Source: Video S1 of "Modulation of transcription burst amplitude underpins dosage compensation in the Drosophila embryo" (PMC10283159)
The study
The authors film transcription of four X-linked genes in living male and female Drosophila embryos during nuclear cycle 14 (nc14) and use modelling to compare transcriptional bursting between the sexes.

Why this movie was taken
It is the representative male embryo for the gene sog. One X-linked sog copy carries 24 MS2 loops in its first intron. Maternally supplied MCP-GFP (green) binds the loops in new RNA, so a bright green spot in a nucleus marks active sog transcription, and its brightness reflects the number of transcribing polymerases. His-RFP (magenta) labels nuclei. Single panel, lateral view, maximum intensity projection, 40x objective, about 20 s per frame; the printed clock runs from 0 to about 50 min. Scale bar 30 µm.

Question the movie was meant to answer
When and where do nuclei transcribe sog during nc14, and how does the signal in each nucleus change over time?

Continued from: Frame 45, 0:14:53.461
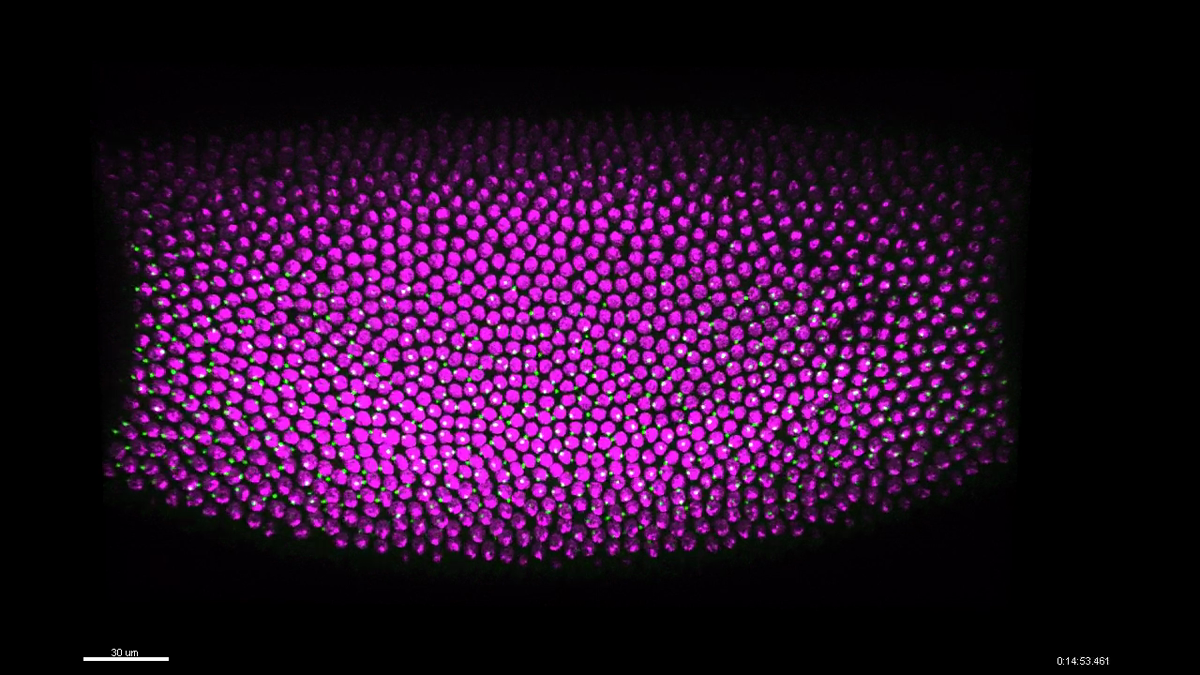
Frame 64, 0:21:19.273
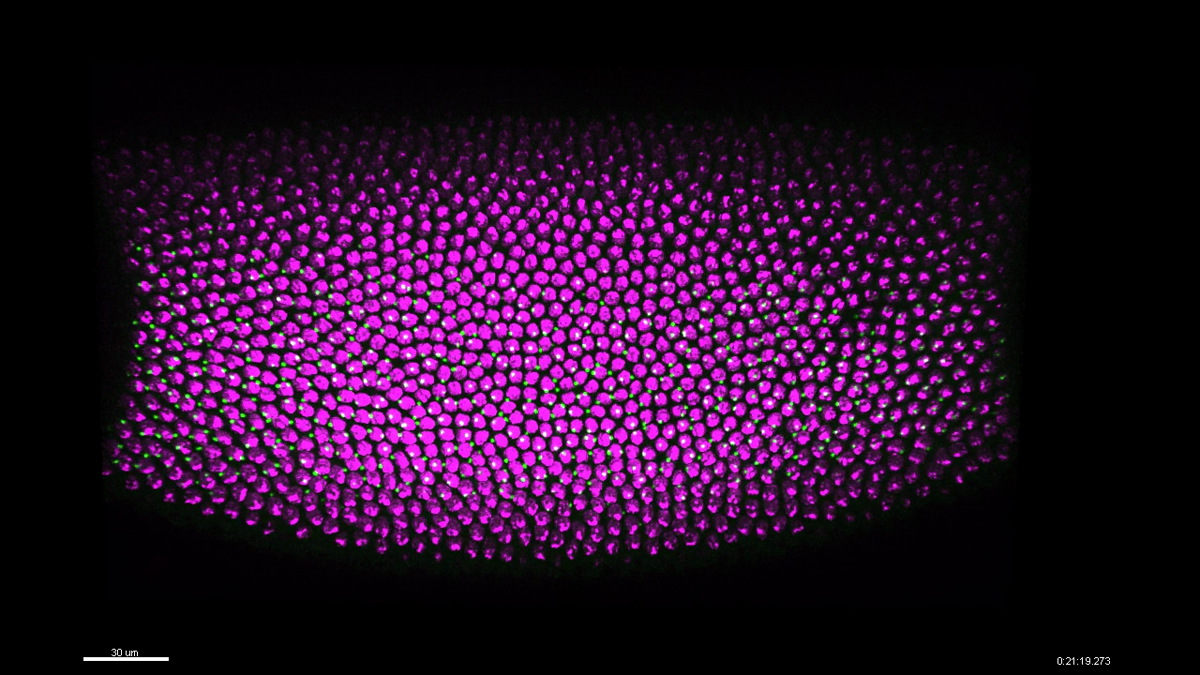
The sog domain is holding a near-steady output while its ventral edge clears. Across the ventrolateral band nearly every nucleus carries an MCP-GFP spot, and about nine in ten of the bright ones stay clearly visible through a four-minute stretch with little change, so polymerase loading and completion appear roughly balanced. More than half of the spots reach the display's brightest level, however, so real fluctuations may be hidden. The dorsal border creeps only about another nuclear row dorsally, mainly at mid-flank, suggesting that its Dorsal-dependent limit is nearly set.

In the most ventral visible rows, spots become sparse gradually, with few left by the end, although nuclei there remain visible and hardly move. This makes Snail repression of the presumptive mesoderm more plausible than it was earlier. Snail is known to act at short range to shut down neuroectodermal enhancers in the mesoderm (PMC10763363); polymerases already on the gene would then finish, which could give gradual loss over minutes. Curvature could also hide some spots at this edge.

His-RFP keeps condensing into bright foci, now lumpier at the mid-flank, as heterochromatin maturation probably spreads through nuclei regardless of sog activity.

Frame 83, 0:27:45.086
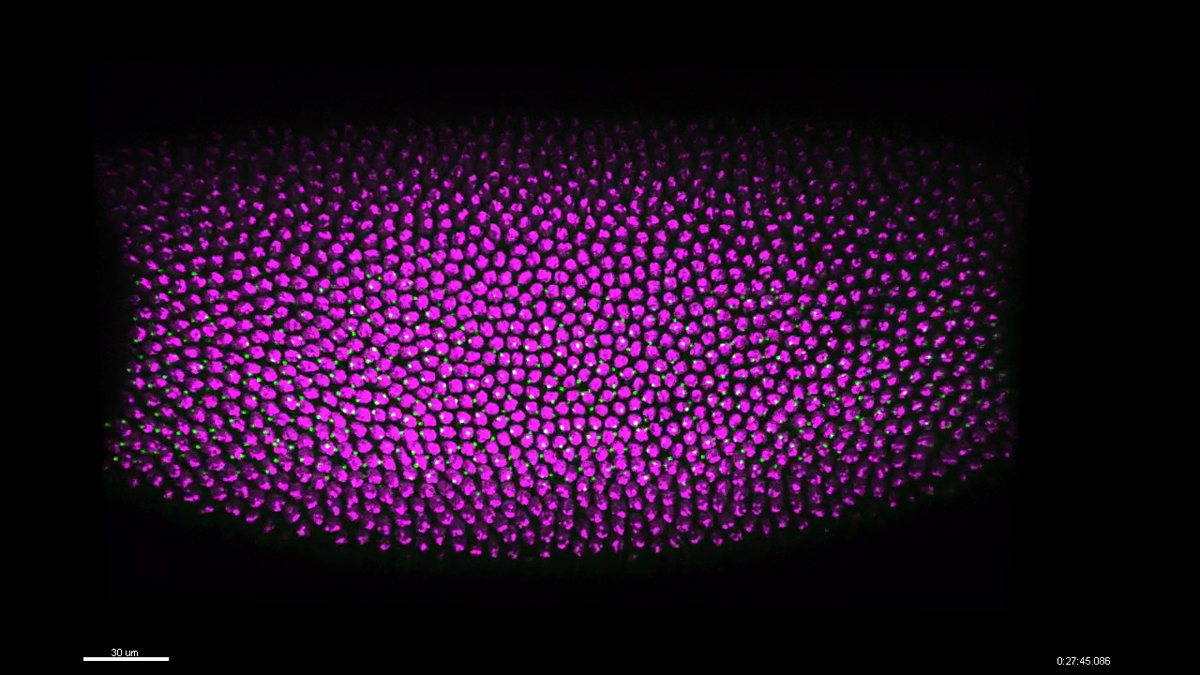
Sog output is moving from its plateau into decline. MCP-GFP spots become fewer and dimmer gradually from early in the interval, falling by nearly a fifth in number and about a third in summed brightness. The loss is strongest in the dorsal part of the domain and at both ends, weakest in the middle. Most nuclei keep spots, some bright, so the tagged copies are not shutting off together. Initiation is probably becoming rarer or stopping nucleus by nucleus while engaged polymerases run off. In other work, nuclear Dorsal becomes more ventrally concentrated during nc14, and Su(H) limits the width of the sog_Distal enhancer's stripe, whereas Runt switches there from early repressor to activator (PMC6927530). Photobleaching is an unlikely main cause, since diffuse MCP-GFP background holds steady; spots leaving the imaged depth could still contribute.

The ventral limit is now clearer: several rows have visible nuclei but almost no spots, next to a row that is still active. This strengthens the case for Snail repression in presumptive mesoderm.

Mid-flank nuclei look slightly smaller and more separated, consistent with the elongation and membrane ingrowth of cellularization, although membranes are unlabelled.

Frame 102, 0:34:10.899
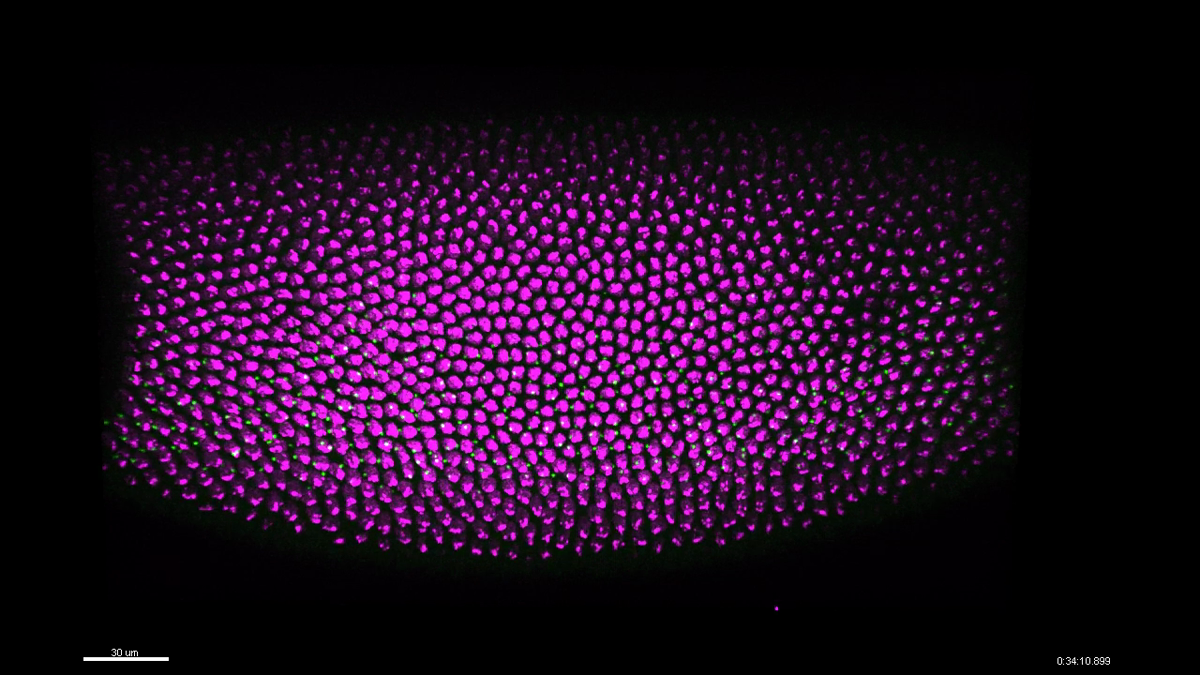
The sog domain is shrinking toward its ventral side as output declines further. MCP-GFP spots thin out gradually, with about 30% lost in these six minutes and many dorsal and central nuclei dim or silent by the end. The survivors cluster mostly in the rows just above the presumed mesoderm. That ventral limit barely moves, while the dorsal border retreats unevenly: by roughly 25 µm in projection at the end that divided later, but little at the opposite end. Dorsal shutdown and ventral Snail repression are therefore probably separate processes. Uniform photobleaching would not readily produce this asymmetry, and the diffuse MCP-GFP background stays steady. A Dorsal gradient concentrating ventrally, Su(H) repression or a switch in enhancer use could stop initiation dorsally, with engaged polymerases then running off; none is visible here. A few nuclei keep bright spots, so loading persists locally.

Mid-flank nuclei look narrower, more lobed and better separated, and those seen obliquely at the ventral edge look drawn out, with a bright His-RFP focus often at the outer end. This strengthens the case for elongation during cellularization. The foci fit the known Rabl arrangement, which places pericentromeric heterochromatin apically.

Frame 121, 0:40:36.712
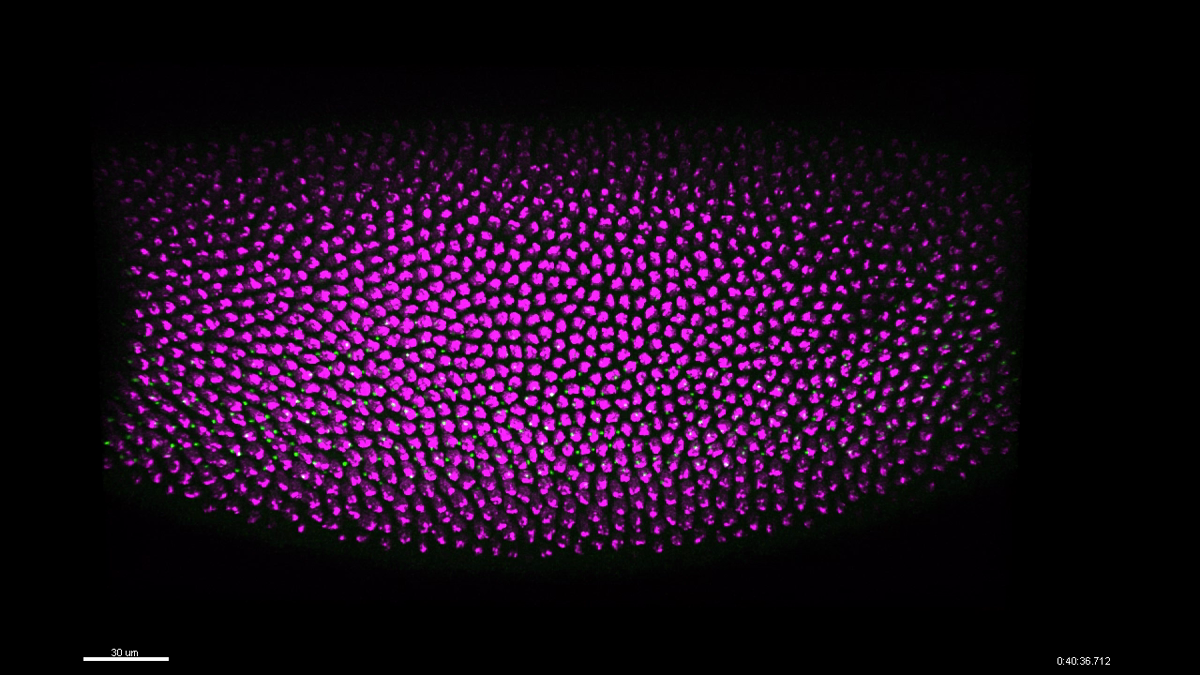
The embryo now sustains sog mainly in a narrow ventrolateral strip, and the decline has slowed. Over these six minutes MCP-GFP spot number falls only by about a tenth, with losses mainly at the dorsal edge, while the rows just above the presumed mesoderm still hold many bright ones along the whole visible length. Because engaged polymerases should clear the gene within minutes, spots this late probably need continuing initiation, not just run-off from the plateau. Local Dorsal could sustain it: in other work sog_Distal activity without Zelda collapses to a thin ventrolateral stripe (PMC6927530), as if Dorsal alone suffices only there. The sharp ventral limit persists with almost no reactivation below it, as expected if Snail repression is stable.

His-RFP masses at the mid-flank become smaller, more angular and better separated, while nuclei move only 1–2 µm, so elongation and heterochromatin compaction probably continue as cells form. Many sog spots lie beside these masses, consistent with the gene's euchromatic location, though projection limits this. No furrow or coordinated tissue flow is evident, so gastrulation has not visibly begun.

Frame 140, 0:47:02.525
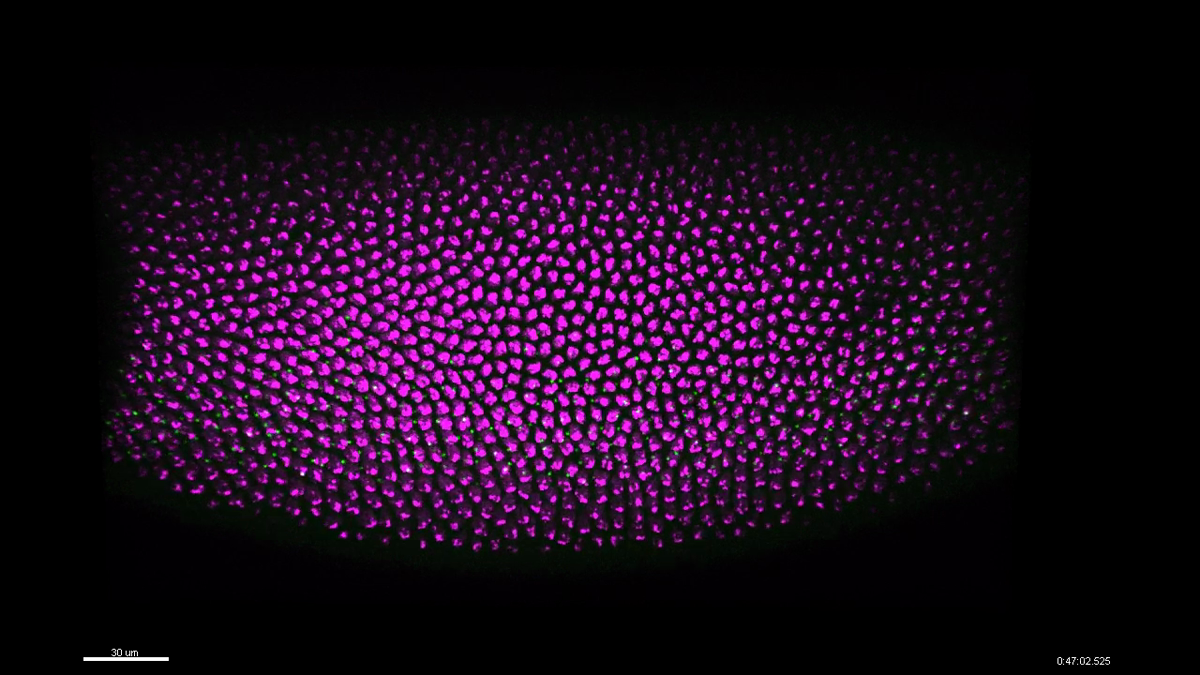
The embryo keeps sog running in the ventrolateral strip, first at a nearly level output and then falling again. Until about 44 min spot number changes little and many nuclei just above the presumed mesoderm still carry MCP-GFP spots; by the close spots are fewer by roughly a quarter and many look smaller and dimmer, so fewer polymerases probably occupy each copy. Spots lying deeper in elongating nuclei could also weaken them; the steady MCP-GFP background makes bleaching a lesser cause. Polymerases engaged during the plateau should have cleared by now, which favours continued initiation at a lower or more intermittent rate.

The late fall occurs along the whole visible strip rather than at one end, so it probably reflects a general weakening of activation with time. The ventral limit still holds, consistent with stable Snail repression.

Dorsal and end nuclei show smaller, often crescent-shaped His-RFP masses, consistent with further heterochromatin compaction and nuclear elongation. Those near both ends shift 2–3 µm toward the middle, perhaps partly because their outer parts fade from view. No furrow or large tissue flow is visible.

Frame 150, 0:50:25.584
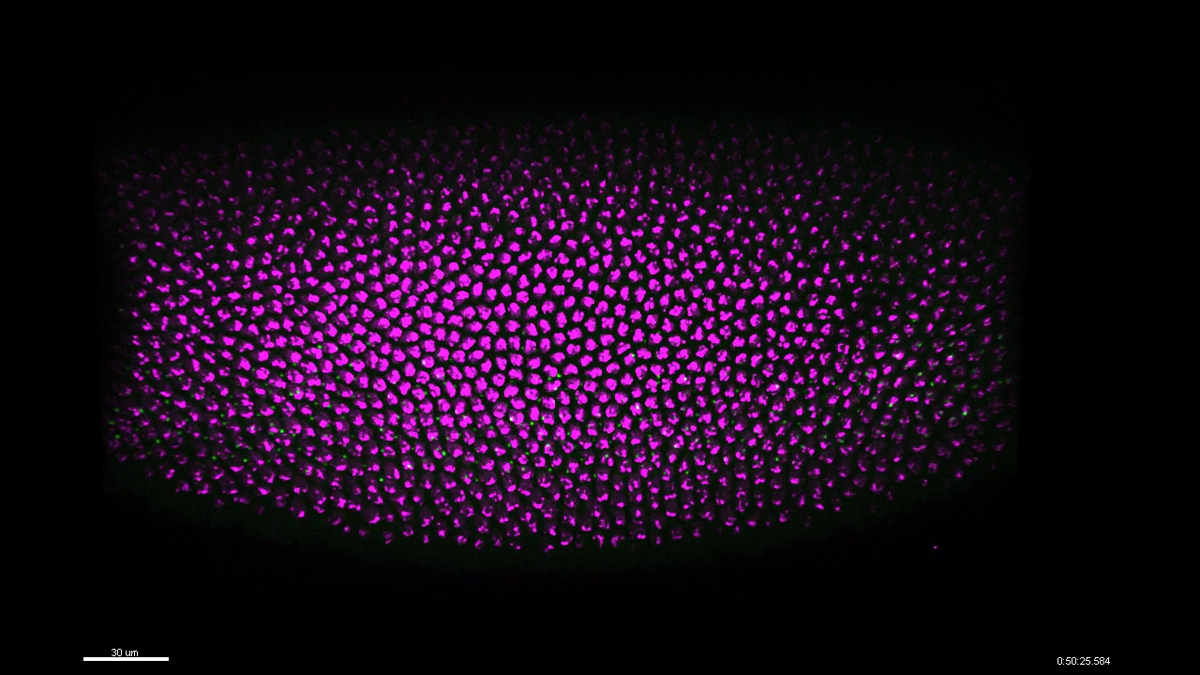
The embryo ends the movie with sog still active in the ventrolateral strip, at a clearly reduced and still falling level. Over these three minutes MCP-GFP spots lose about a third or more of their number, depending on how bright a spot must be to count, and most survivors weaken; the ventral border holds and the dorsal one hardly moves. Over half of the brightest ones stay in the same nuclei throughout, so those copies are probably still loading polymerases while neighbours load rarely or have stopped. Greater depth in elongating nuclei may account for some of the dimming. Weak, scattered spots persist along the whole visible strip, both ends included, so no region of it has shut off completely. Rows below the strip remain nearly silent, consistent with stable Snail repression.

His-RFP masses at the dorsal side and ends become dimmer, smaller and often crescent-shaped or split, probably as nuclei elongate and heterochromatin compacts further, with some bleaching of His-RFP. Nuclei move only 1–2 µm and no furrow appears, so gastrulation has not visibly begun, though the ventral midline is probably out of view.

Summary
The embryo divides its shared-cytoplasm nuclei once more, then reads the dorsoventral gradient out as sog transcription. At 0:00 chromatin is condensed and about 60 leftover MCP-GFP spots mark nuclei that have not yet divided; anaphase sweeps inward from both ends and is nearly complete by about 1 min. The wave carries nuclei near both ends some 14 µm away from the middle, and most of that is recovered between about 2:20 and 5 min. Nuclei then swell and decondense while sog stays silent. Persistent spots first appear at about 6:25 near the end that divided first, and spread to a broad band by 8:27, probably once Dorsal and Zelda have re-entered nuclei and polymerases have transcribed the intronic loops. The active domain spreads dorsally, mostly by about 12 min, and output stays near a plateau from about 13 to 21 min, with nearly every nucleus in the band active. The most ventral rows clear progressively until about 28 min, consistent with Snail repression. From about 21 min spots decline, chiefly dorsally; the fall slows between about 36 and 44 min and then resumes, leaving a ventrolateral strip that is weaker but active at 50 min. Meanwhile nuclei appear to elongate and heterochromatin compacts, as expected during cellularization. Gastrulation is not visible.

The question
The movie answers when and where clearly at the tissue level, but the signal in each nucleus only partly. sog is silent at 5:04, just starting at one end at 6:25, active in a broad, presumably ventrolateral band at 8:27, widespread by 14:53, thinning by 34:10 and weak but persistent at 50:25. Individual nuclei usually show one spot that appears, brightens, holds, and then dims or vanishes at different times. During the plateau more than half of the spots saturate the display, so burst frequency, duration and loading rate need tracked traces from the raw data; depth and projection also limit apparent losses. The steady MCP-GFP background argues against bleaching as the main cause of the decline. One spot per nucleus fits a single tagged copy but does not establish sex: the companion sog embryo also shows single spots and a similar rise and fall. Dosage compensation needs the quantified comparison between the sexes.

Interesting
1. Ventral rows show some spots early, then lose them gradually, and tissue movement is too small to explain it. Snail may reach repressive levels only after sog has started, with engaged polymerases finishing. I am moderately sure; curvature could hide spots. Test: film a ventral view with live Snail and in snail mutants, using 5′ and 3′ loops to separate run-off from new initiation.

2. The late dorsal border retreats much farther at the end that divided later (about 40 µm in projection between about 20 and 40 min) than at the first-divided end (15–20 µm). Ventral concentration of Dorsal, Su(H) repression or region-specific use of enhancers could set this; Runt acts on sog_Distal as an early repressor and later activator (PMC6927530). My confidence is moderate that the difference is real and low about its cause. Test: film with an axis marker and live Dorsal, with Su(H) or Runt sites mutated and with each sog enhancer deleted.

3. A compact, bright His-RFP body stays near the gap's end from 0:00 to about 9:30, moving with its neighbours while they divide and decondense, then fades into or under an adjacent nucleus. It may be a damaged nucleus from an earlier division. I am unsure. Test: 3D tracking with centrosome and DNA-damage markers, including Chk2 mutants.

